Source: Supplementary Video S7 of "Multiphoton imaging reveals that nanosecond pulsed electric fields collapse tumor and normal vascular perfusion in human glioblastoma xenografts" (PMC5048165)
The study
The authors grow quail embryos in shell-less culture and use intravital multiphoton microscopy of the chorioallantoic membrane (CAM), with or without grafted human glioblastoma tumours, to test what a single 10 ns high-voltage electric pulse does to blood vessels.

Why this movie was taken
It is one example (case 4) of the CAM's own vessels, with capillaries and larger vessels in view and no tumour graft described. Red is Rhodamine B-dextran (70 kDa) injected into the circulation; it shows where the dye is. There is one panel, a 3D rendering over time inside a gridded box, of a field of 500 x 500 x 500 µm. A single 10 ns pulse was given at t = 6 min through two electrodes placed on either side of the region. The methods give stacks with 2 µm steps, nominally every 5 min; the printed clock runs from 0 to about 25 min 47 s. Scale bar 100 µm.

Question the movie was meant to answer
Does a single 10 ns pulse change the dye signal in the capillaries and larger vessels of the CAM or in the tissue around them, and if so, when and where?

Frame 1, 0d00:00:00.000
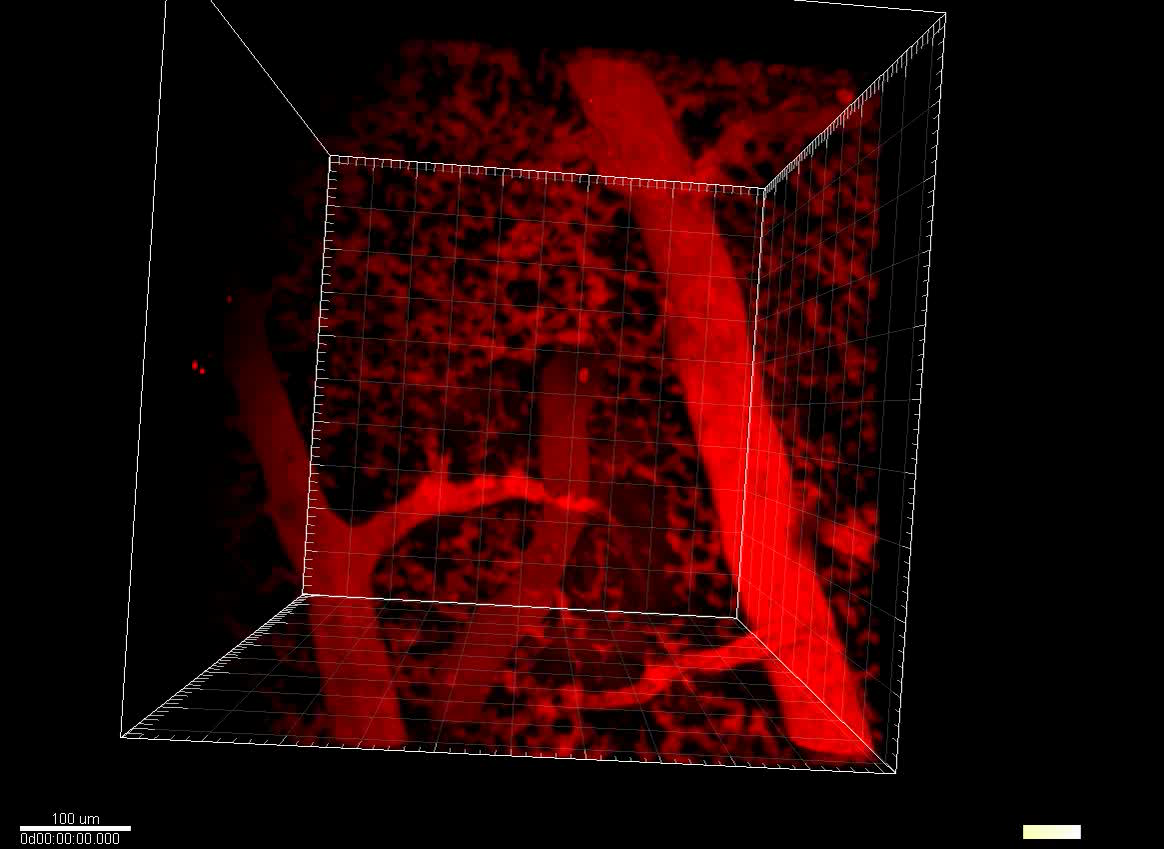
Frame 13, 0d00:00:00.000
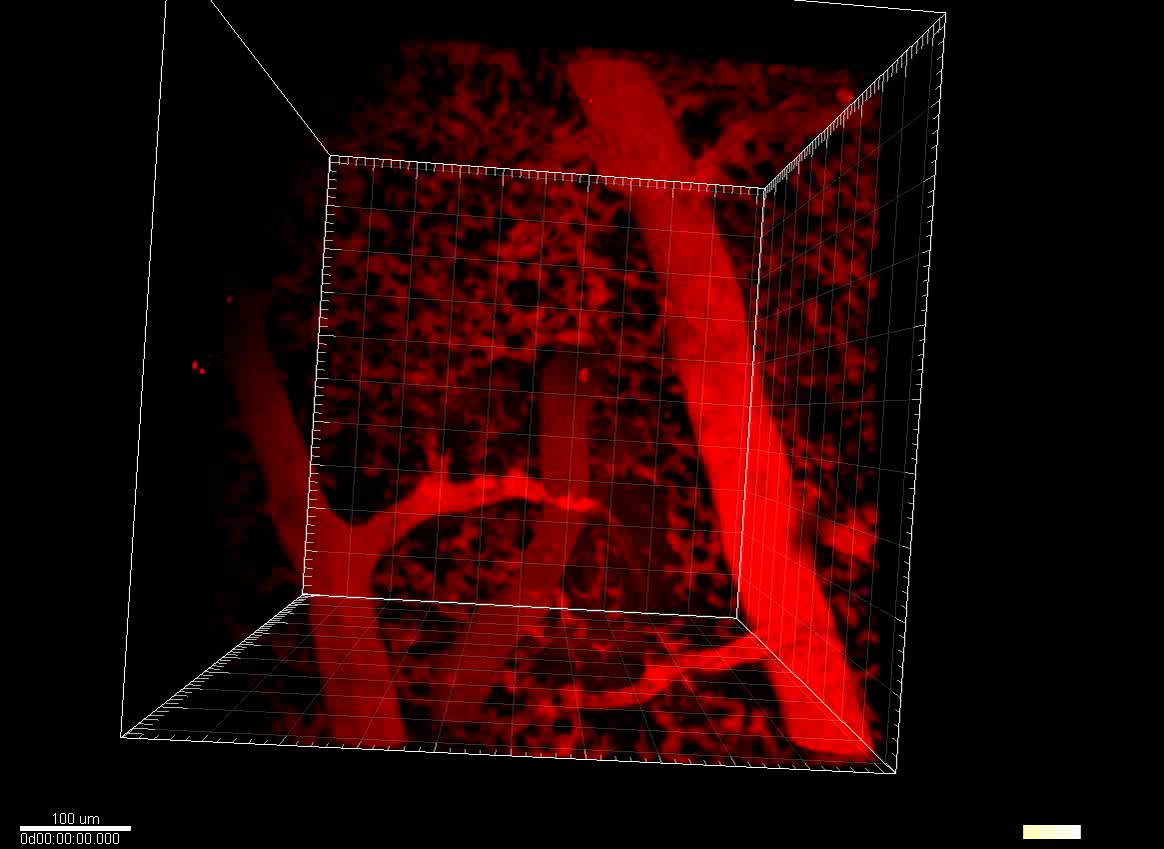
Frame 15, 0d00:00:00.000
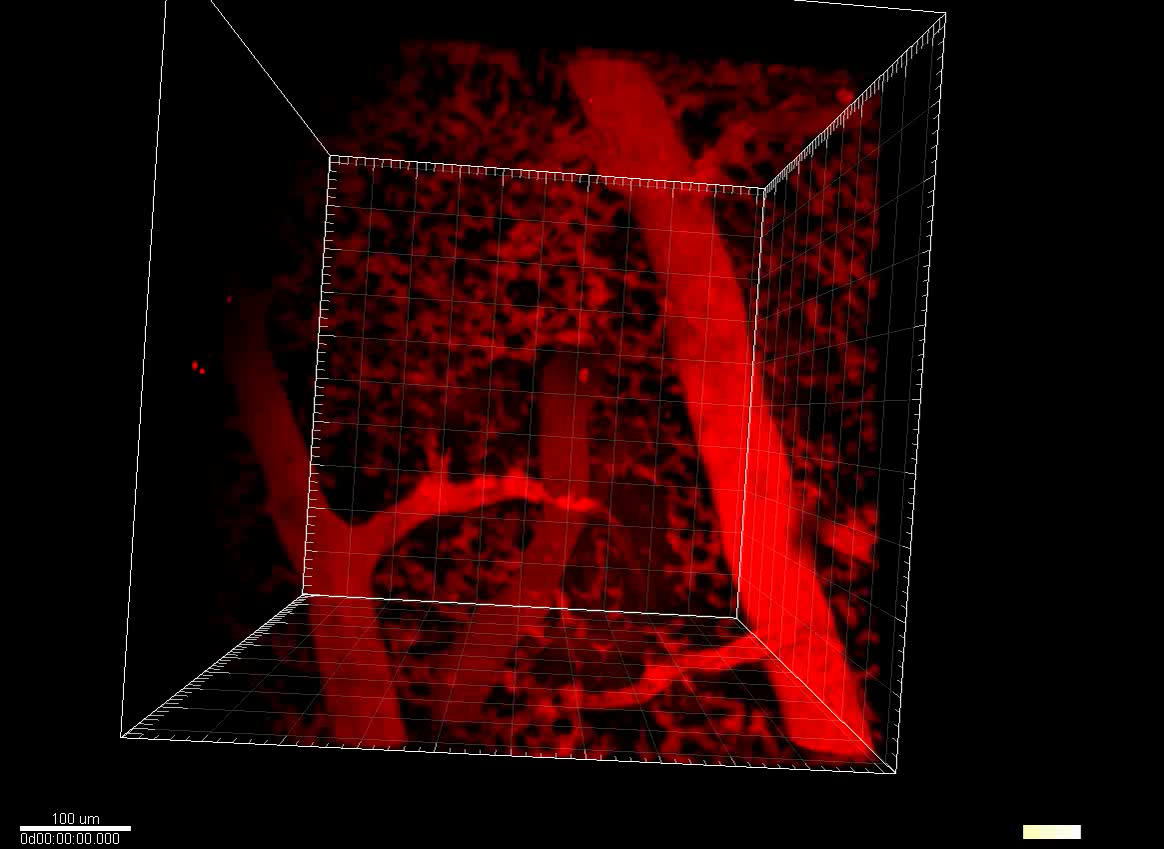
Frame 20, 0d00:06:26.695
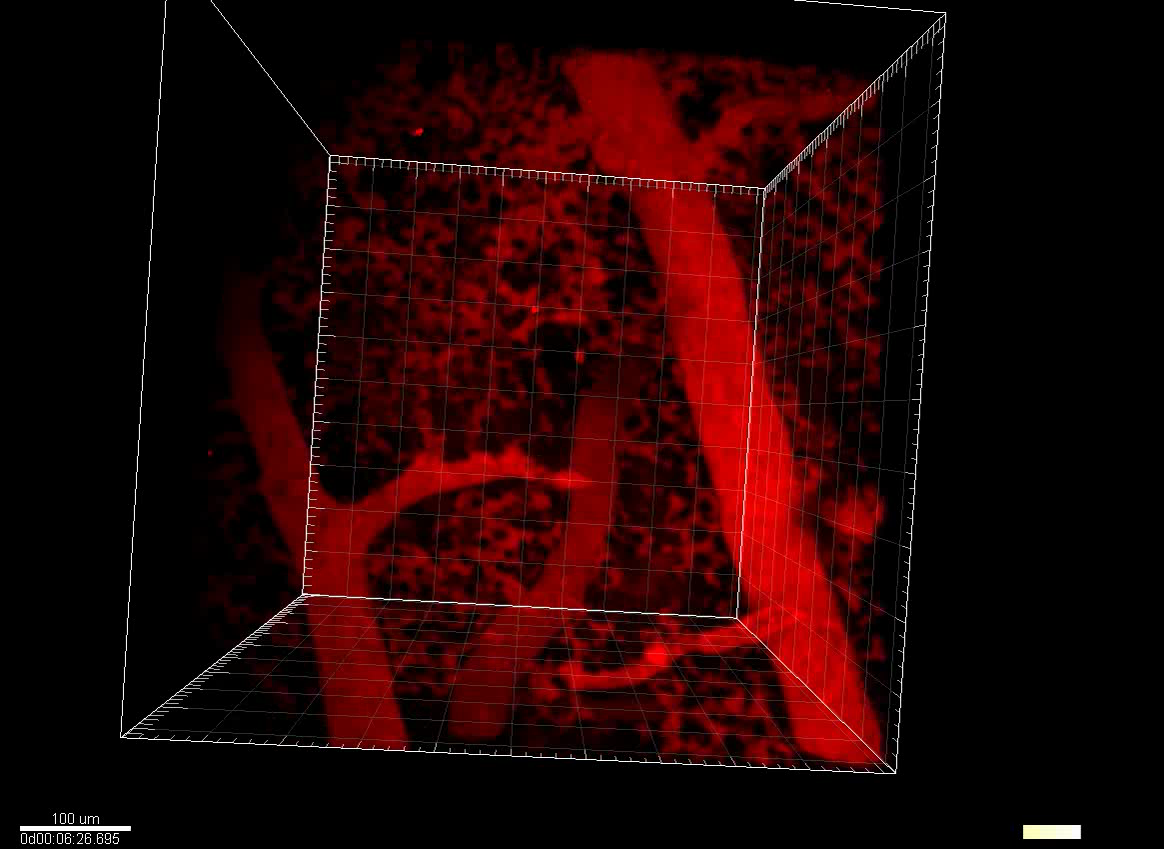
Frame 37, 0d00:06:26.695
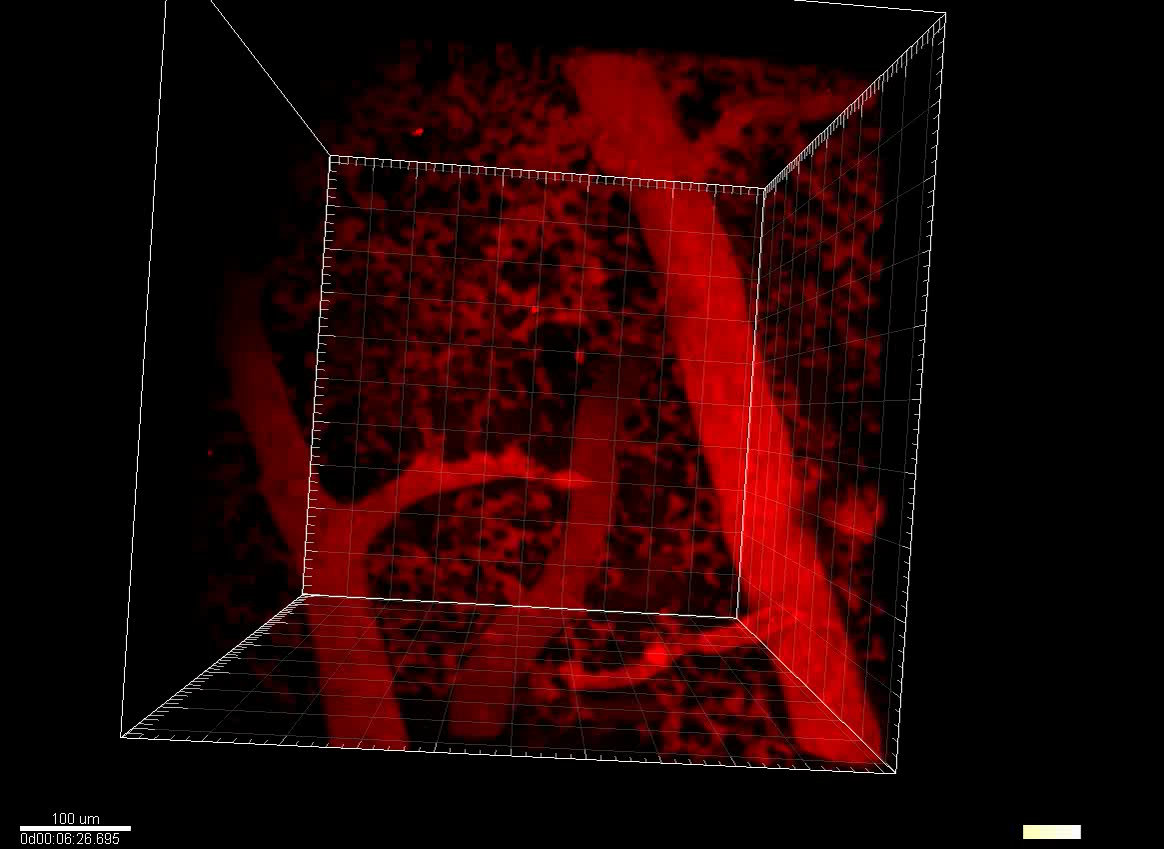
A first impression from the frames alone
The trunk narrows off-centre, and the flank whose lumen edge hardly moves is the one beside which dye floods the tissue. Seen: between 6 min 27 s and 12 min 53 s the filled lumen retreats mostly from the outer flank, while along the upper and middle course the inner edge stays near its old line. At 19 min 20 s the strong haze lies beside the inner flank. The notes report both asymmetries separately but do not link them. Inference: the two walls may have responded differently, with the outer wall contracting or thickening and the inner wall failing to contract and leaking. Electrodes on either side of the region could make the two faces experience the field differently. Sideways tissue shift, a cell-packed part of the lumen, or leaky neighbours on the inner side are alternatives.

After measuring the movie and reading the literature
Off-centre vessel narrowing is probably mostly tissue shift
In this one vessel the dye-filled channel seems to narrow from one side only after the pulse, but where the neighbouring tissue could be tracked it slid sideways at the same time, and subtracting that slide leaves both sides closing in by similar amounts.

Two tests the claim needs cannot be run: true cross-sections (only fixed-view renderings exist) and reversed electrodes or wall labels. The tests that could be run went mostly against it.

A single 10 ns pulse is followed in this quail CAM by narrowing of one dye-filled trunk and later by dye in the tissue. The first reader saw the trunk narrow from its outer side, the inner edge stay put, and the dye cloud appear beside that inner edge, and suggested that one wall contracted while the other failed and leaked.

On screen the asymmetry is real. There are only five time points. Between 6.4 and 12.9 min, in 7 of 7 segments, the outer edge retreats 35-45 px and the inner edge moves 6 px or less. At 19.3 min the inner tissue is about twice as bright as the outer (139-185 vs 61-92, y 300-600).

But the tissue was not still. With the trunk masked, matching of capillary texture recovers a consistent shift from 0 to 6.4 min. From 6.4 to 12.9 min, 8 of 8 inner windows move 11-18 px toward the inner side. On the outer flank 3 of 6 windows, all in the middle and upper trunk, match well and move 28-33 px the same way; the other 3 do not. The mean, about 22 px, resembles the trunk midline's 20 px. Removing it leaves similar closure on both edges, about 24-26 and 18-20 px. Against its neighbours the 'still' inner edge is not still.

Evidence against my reading: the windows overlap, the outer null is biased toward inward shifts, the left vessel's midline and the outer knob barely moved, and the lower outer flank could not be registered. Depth motion cannot be separated from sideways motion. I put the reading at about 70%.

The link to leakage is seen in 0 of 2 other pulsed movies, compared without registration: in S5 haze is equal or slightly stronger at the moving edge; in S3 off-centre narrowing occurs without a flood. In this movie haze sometimes peaks 40-60 px from the trunk and largely reaches the outer flank by 25.8 min, so the source is unresolved.

The source paper reports narrowing and expanding extravasation (Figs 5, 6), says nothing on asymmetry and describes no registration. Constriction with raised permeability is known for longer pulses (PMC3608732); capillary leak is modelled in PMC4368817.

Conclusion: for this one trunk, ordinary narrowing plus tissue displacement, with a separate one-sided dye front. Wall contraction, leak source and the cause of the tissue movement are untested. A dye-poor strip at 25.8 min might be wall or packed cells; nothing here shows it.

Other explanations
1. One wall contracts while the other fails to contract and leaks. FOR: raw edges and early haze coincide in 1 of 1 trunk here. AGAINST: 8 of 8 inner windows show the tissue sliding away from the 'still' edge, and 0 of 2 other movies show the link. About 7%.
2. Unlabelled material (packed cells, thickened wall) fills the vacated outer strip. FOR: at 25.8 min the strip is dimmer than both sides (117 vs 193 and 162, y 400-500) and, low on the trunk, the dye-poor band matches the old lumen outline; left vessel and knob hardly moved. AGAINST: 3 of 6 outer windows put capillary tissue about 30 px further in. The lower outer flank was not registered, so this remains open there. About 15%.
3. Motion in depth seen in perspective. Fits a single oblique view and a shift that differs between vessels; cannot be separated from sideways motion. About 8% as the sole cause, otherwise part of the best explanation.
4. For the haze only: leaky capillaries or other vessels on the inner side rather than the trunk wall. FOR: in some segments haze dips beside the trunk and peaks 40-60 px away. AGAINST: in others it is flat up to the trunk; source not resolved at 6 min spacing. About 60%.
5. Uneven field between electrodes: the model is relatively homogeneous centrally, but electrode orientation in this movie is unknown; untested.

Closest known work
Nearest: PMC5048165 (source, opened): a single 10 ns pulse narrows large CAM vessels, with or without leakage; same phenomenon, no edge-by-edge analysis.
PMC3608732 (opened, passages): 100 us pulses give rapid constriction plus raised permeability to 70 kDa dextran in mouse windows; same pairing, longer pulses, no wall-side comparison in the passages read.
PMC4368817 (opened, passages): dextran leak after electroporation modelled for capillaries, larger vessels excluded because they constrict; compatible with a capillary source here, different pulses and tissue.
PMC5910485 (abstract only): polarity-dependent dye entry into single cells; a lead only.
Left as new: nothing biological; only the caution that raw-frame edges in these renderings are confounded by tissue movement.

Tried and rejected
- Half-height edge walk failed where capillaries touch the trunk; steepest-gradient edges used.
- Knob centroid and left-vessel midline give almost no shift. They count against a rigid shift of the whole volume; I weigh them less because the knob breaks into fragments and the left vessel is a separate, fainter vessel.
- Unmasked patches were contaminated by the trunk edge; masked version with null used.
- Whole-flank templates, and 6.4 to 19.3 or 25.8 min matches, mostly at null level; not relied on.
- S5 upper-branch edge measures failed; discarded.
- A faint outer side branch that seems to reach the narrowed trunk at 25.8 min (a check picture) was not measured.
- Registration of S3 and S5, and viewing the supplementary figure images, were not done: the call budget was spent.

